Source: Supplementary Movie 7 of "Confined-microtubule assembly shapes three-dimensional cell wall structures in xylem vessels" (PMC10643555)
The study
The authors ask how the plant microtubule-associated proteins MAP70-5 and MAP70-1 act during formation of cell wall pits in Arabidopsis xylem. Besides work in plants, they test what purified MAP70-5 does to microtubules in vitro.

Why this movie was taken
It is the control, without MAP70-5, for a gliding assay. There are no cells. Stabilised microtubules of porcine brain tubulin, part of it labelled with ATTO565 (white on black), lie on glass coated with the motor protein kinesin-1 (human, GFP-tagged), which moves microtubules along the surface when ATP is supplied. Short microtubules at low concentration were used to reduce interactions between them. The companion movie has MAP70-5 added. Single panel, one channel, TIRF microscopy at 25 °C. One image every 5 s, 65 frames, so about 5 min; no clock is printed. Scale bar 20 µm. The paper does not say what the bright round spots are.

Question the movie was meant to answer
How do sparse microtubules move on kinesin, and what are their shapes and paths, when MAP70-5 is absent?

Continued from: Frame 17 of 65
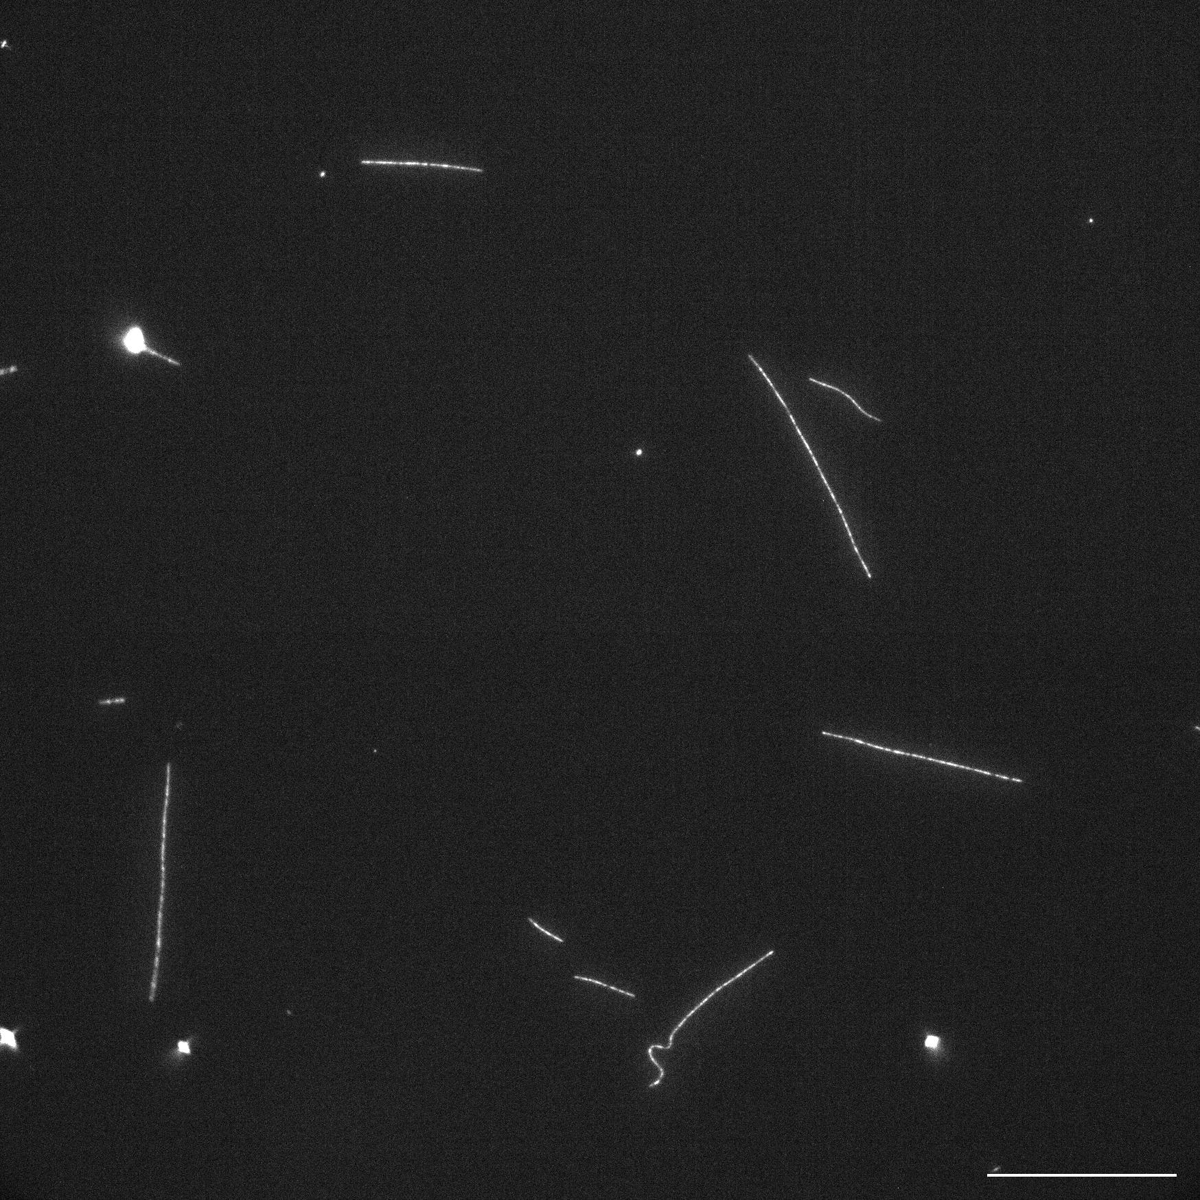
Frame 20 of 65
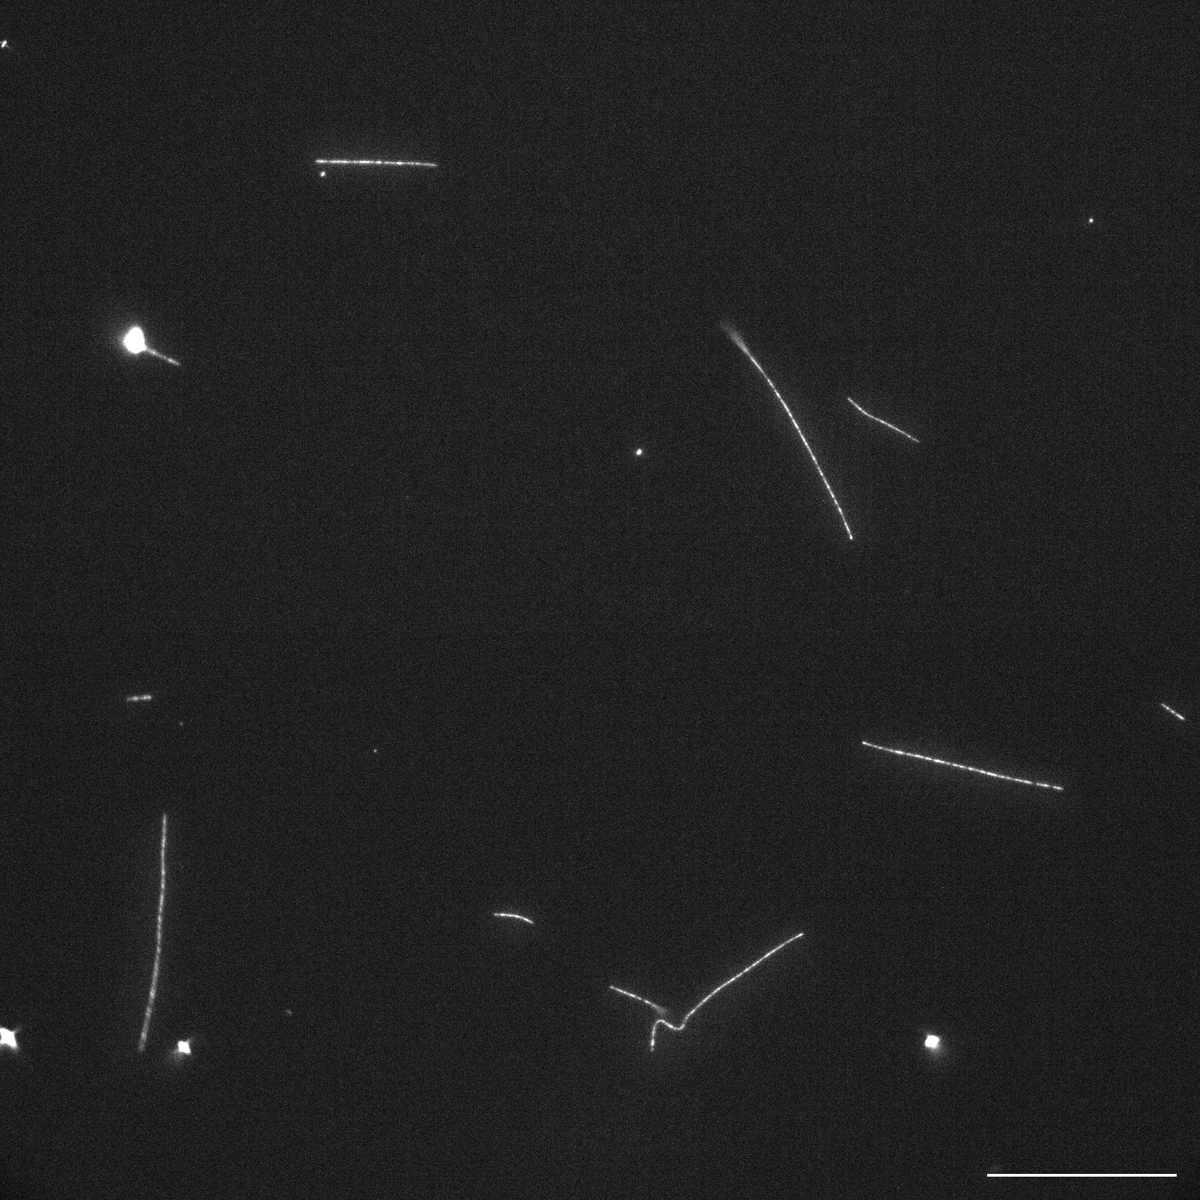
The buckled microtubule is releasing its stored bending. Within the first 5 s the lower half of the S springs open into a single arc, the tail swings sideways and the upper corner shifts by 2 µm or more, its crest blurring as if it briefly left the glass. That fits the last rear kinesins losing their grip, or the snag giving way, so that the elastic lattice recoils; contour length is roughly unchanged, so it has not broken. This corrects my fixed resistance point: the corner can move. Tip and tail then both advance at about 0.28 µm/s, so slack no longer builds, and the remaining bend is probably held by motors.

The longest microtubule's leading end, sharp until now, fans out, so free-tip swinging is not limited to short filaments. The other tip-swinging filament, the short one, also smears at its front as it nears the buckle, still without clear contact.

The crosser curves in the open, again without a collision. The shortest fragment stays slow, near 0.2 µm/s, supporting a lasting deficit such as few engaged motors.

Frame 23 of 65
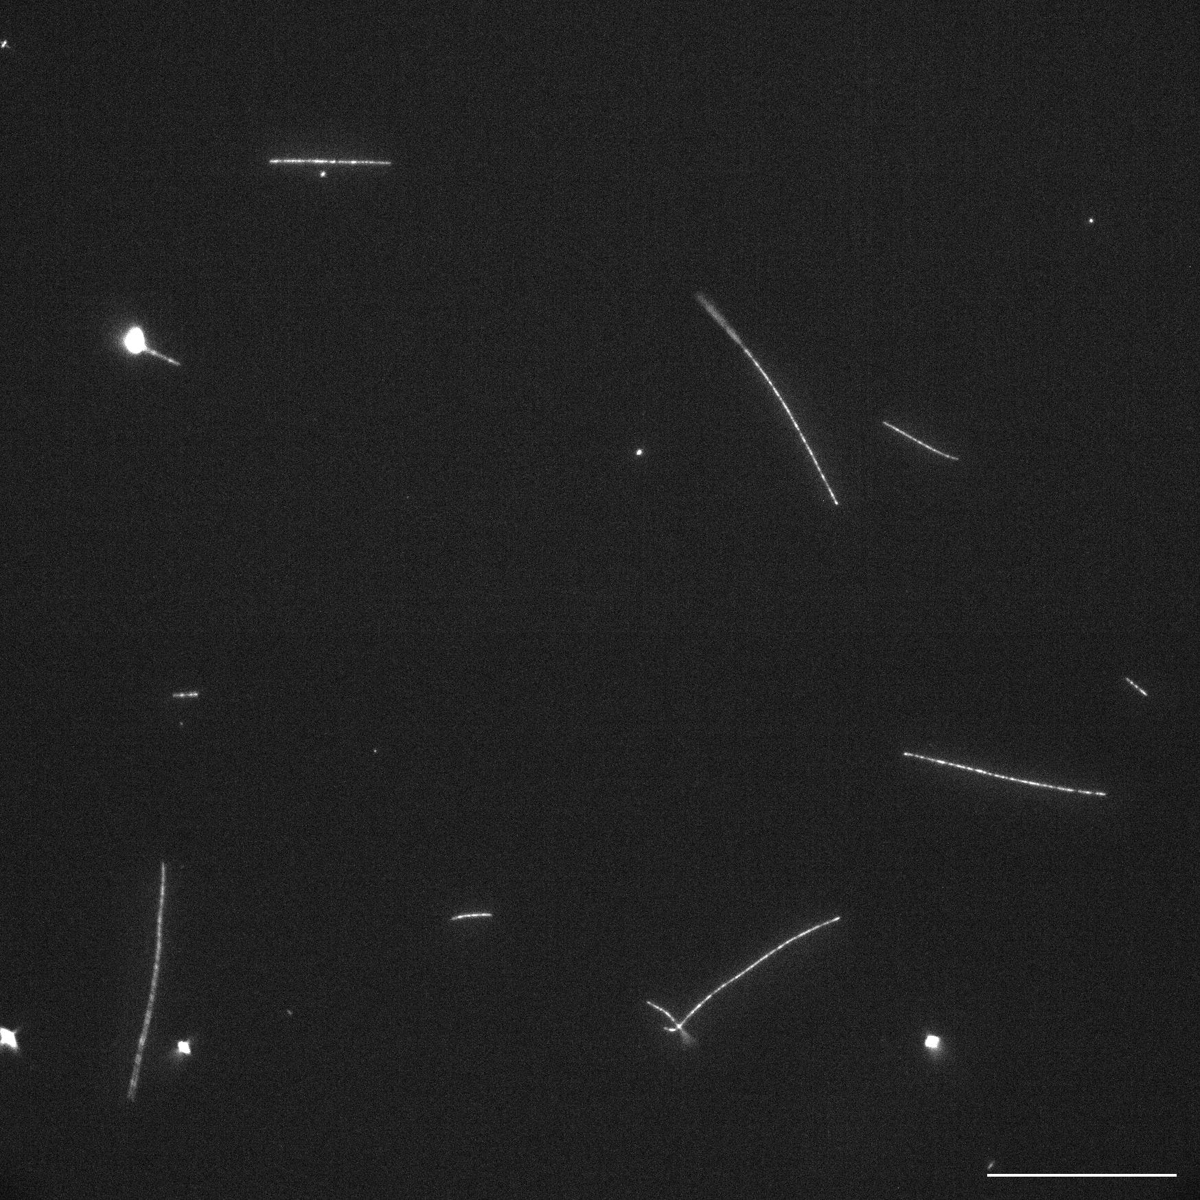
Kinesin-1 is pulling the buckled microtubule out of its loop, and the lattice sheds most of its stored bending. Tip and tail both advance at about 0.28 µm/s along the filament, so no new slack forms. Between 5 and 10 s the remaining arch opens and the tail flips from below to above the corner, as a stiff polymer would recoil once its last rear motors let go. The sharp bend survives near the corner, probably held by motors there.

The tip-swinging short microtubule now reaches this filament, curves about 25° and crosses at the corner without slowing. Contact may have guided it, but its smeared tip could have swung that way unaided. It fans out again beyond the crossing, and no bundle forms.

The longest microtubule's softened front extends over several micrometres, suggesting a longer front stretch lacks motors while the rear keeps pushing. Its swing is widest midway and narrower in the last image, as if a motor briefly checked it.

Both gliding fragments near 2.7 µm now make about 0.31–0.32 µm/s, undercutting my lasting deficit for the shortest: small size alone does not slow a filament.

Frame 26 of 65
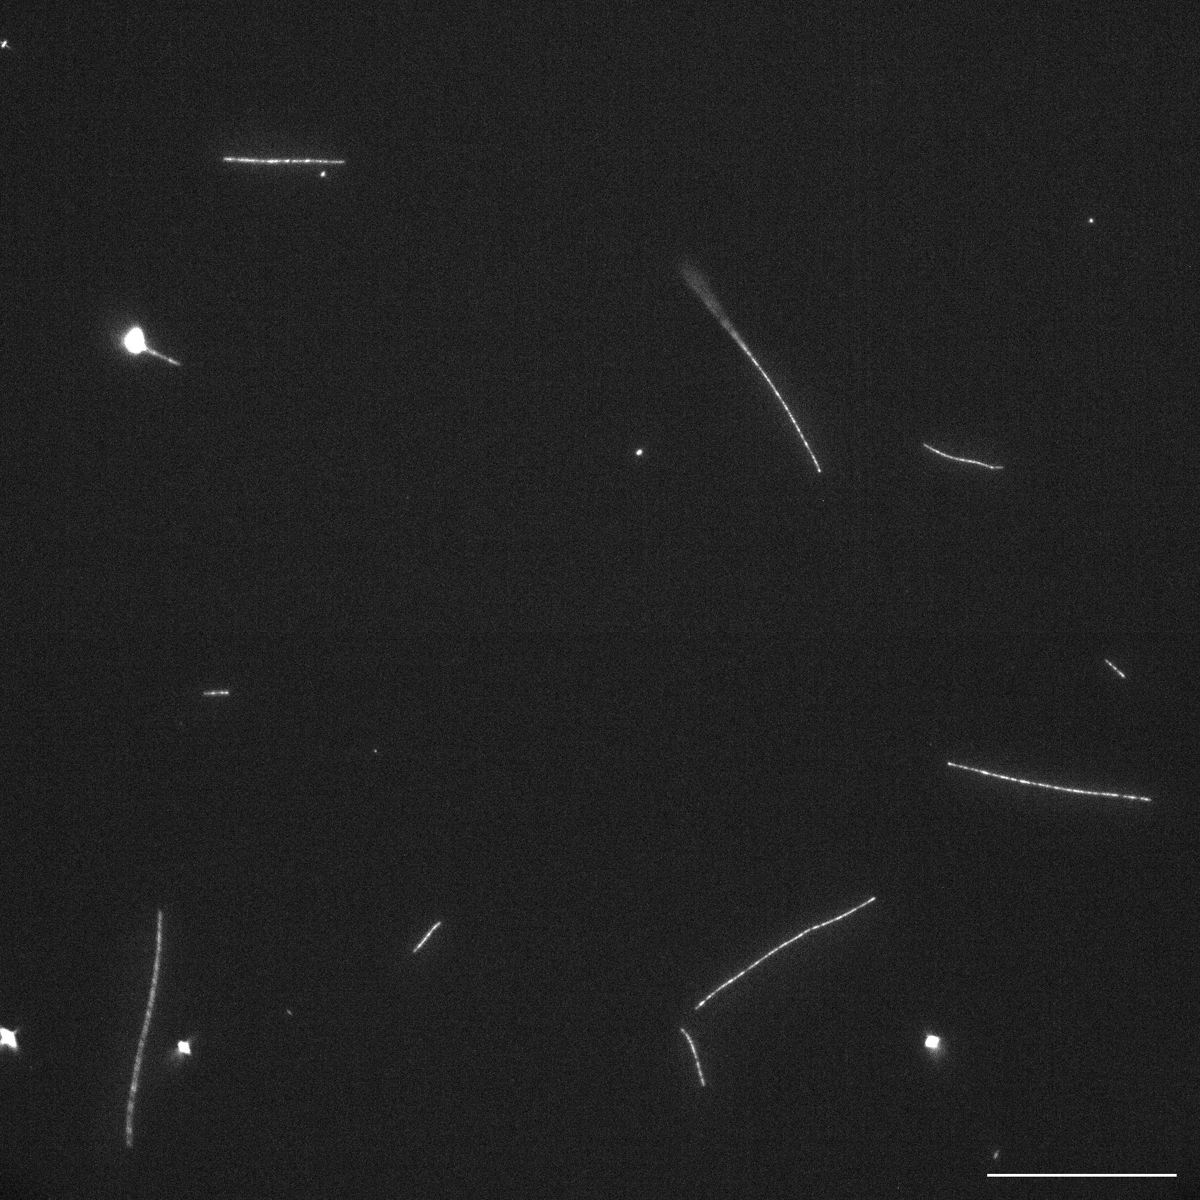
Kinesin-1 has pulled the buckled microtubule clear of its trap, and the lattice has recovered elastically. Its hooked tail slips out within 5 s; tip and tail keep about 0.28 µm/s, and the roughly 22 µm length is unchanged, so the tight bending caused no break or lasting fold.

The crossing short microtubule's tip sharpens beyond the corner on a heading about 35° steeper, as expected after motor recapture, and the shaft follows. The two separate without bundling or leaving a new kink.

The longest microtubule's blurred front lengthens from roughly 6 to 8 µm, while the sharp part starts at nearly the same place on the glass. Rear motors are probably feeding filament past the last front motor. It makes only about 0.26 µm/s.

The former crosser turns sharply on open glass, then straightens, without contacting another filament.

Both fragments slow again to about 0.2 µm/s, so I dismissed a size effect too soon: few engaged motors may make their speed intermittent.

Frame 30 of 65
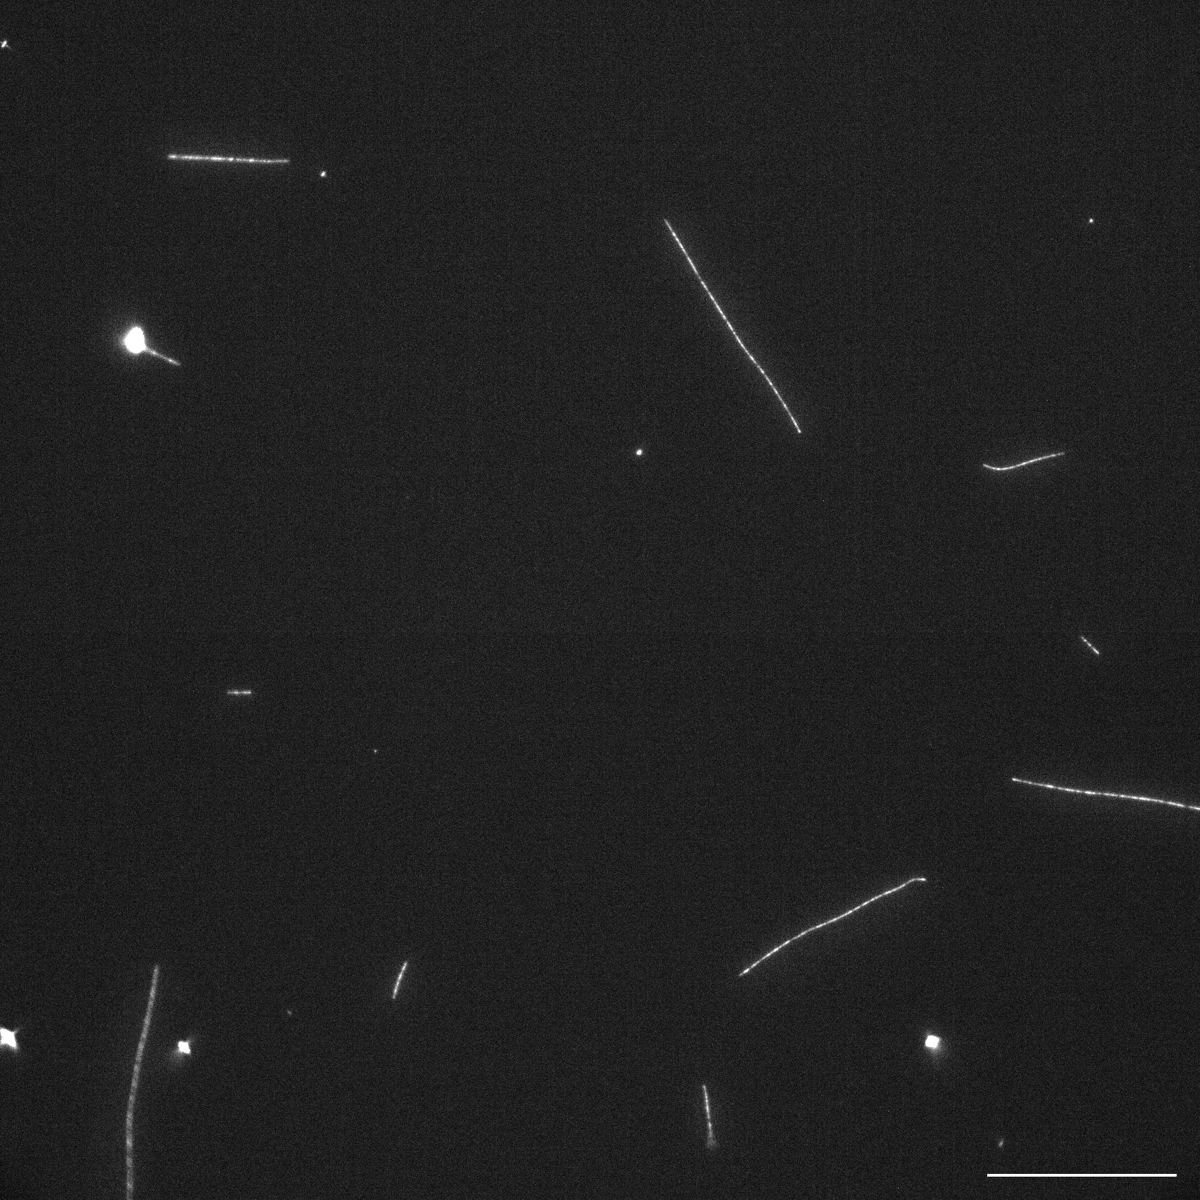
Kinesin-1 recaptures the longest microtubule, ending its long period of free-tip swinging. The blurred front fans widest over the first 10 s, narrows over the next 5 s, then lies sharp to its tip. The filament keeps nearly its old heading: stiffness probably limits the turn even when several micrometres are loose. Recapture brings no faster gliding; its tail stays near 0.24 µm/s.

The short microtubule to its right turns through roughly 35° on open glass without slowing from about 0.33 µm/s. It threads through a bend fixed on the glass, probably held by motors.

The formerly buckled microtubule's front micrometre turns abruptly within the last 5 s. With no smear beforehand, a brief snag, sideways motor pull or lattice damage from its earlier buckling seems likelier than thermal wandering. It has not buckled again.

The two fragments slow to about 0.13 and 0.18 µm/s, so sparse motor engagement remains plausible; yet the slow longest filament shows that length alone does not set speed.

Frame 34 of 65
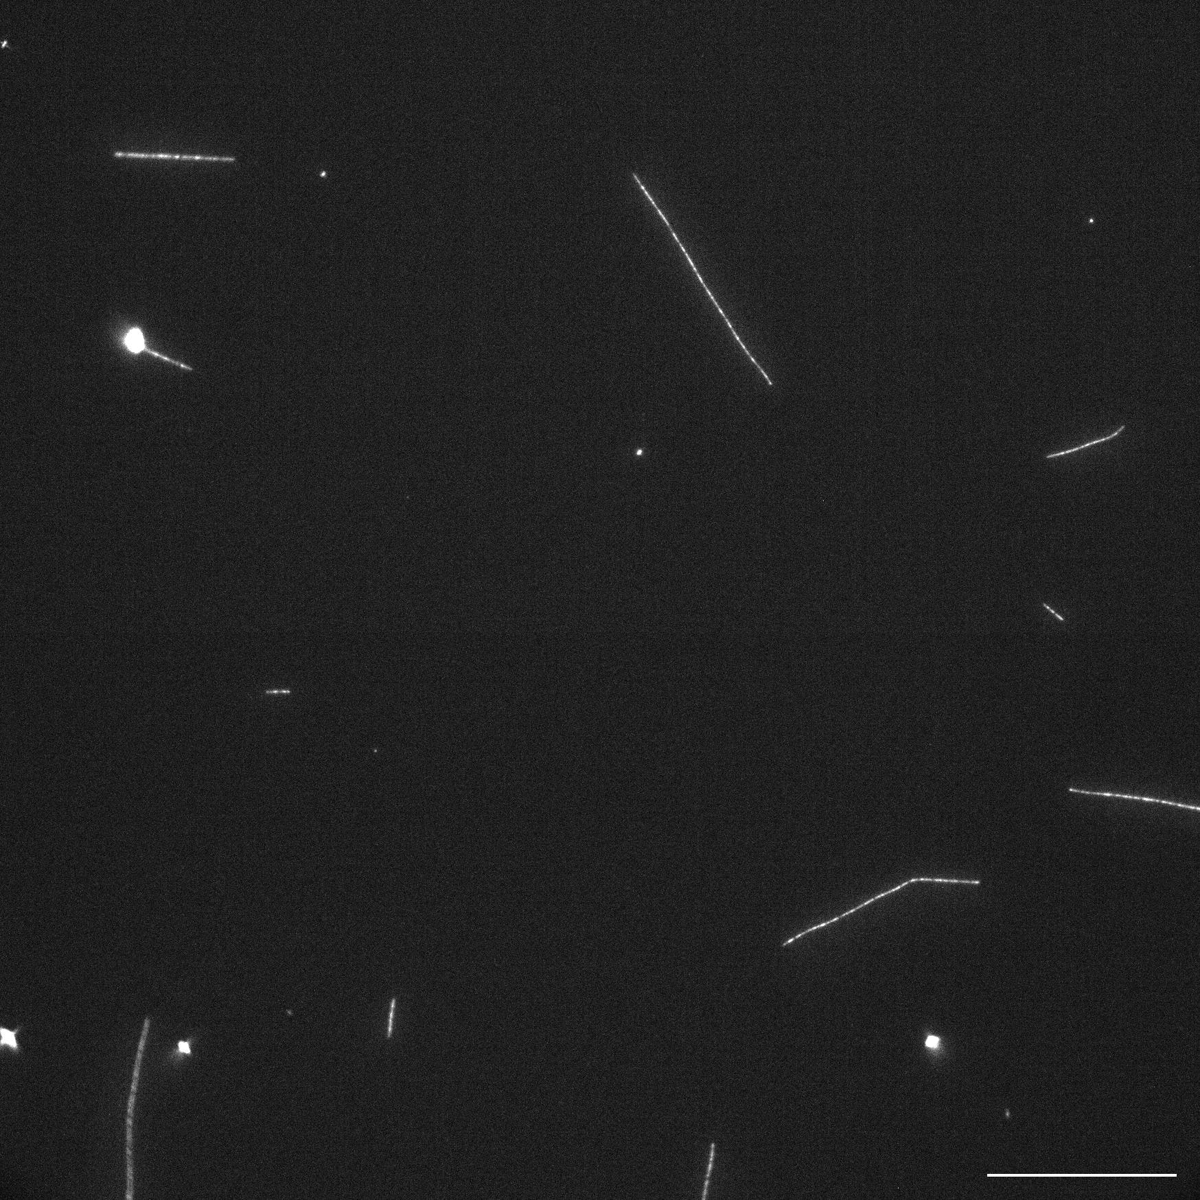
Kinesin-1 has begun driving the microtubule long stuck beside the large bright spot. It stays put for 10 s, then its free end creeps about 0.3 µm and, within the last 5 s, advances a further 1.1 µm while its other end remains in the glare. Motors probably overcame its attachment; growth is unlikely in a stabilised filament.

The formerly buckled microtubule now threads at 0.28 µm/s through a fixed bend of about 30°, its straight front lengthening to roughly 7 µm. The bend does not travel with the lattice, so motors probably hold it, weakening my lattice-damage idea. On open glass, the short microtubule to the right straightens as its tail clears its old bend, then turns its sharp tip within the last 5 s.

The longest microtubule recovers to about 0.30 µm/s, so my remark that recapture brought no faster gliding was premature. Both fragments vary between about 0.15 and 0.36 µm/s while longer filaments move more evenly, supporting intermittent drive by few motors.

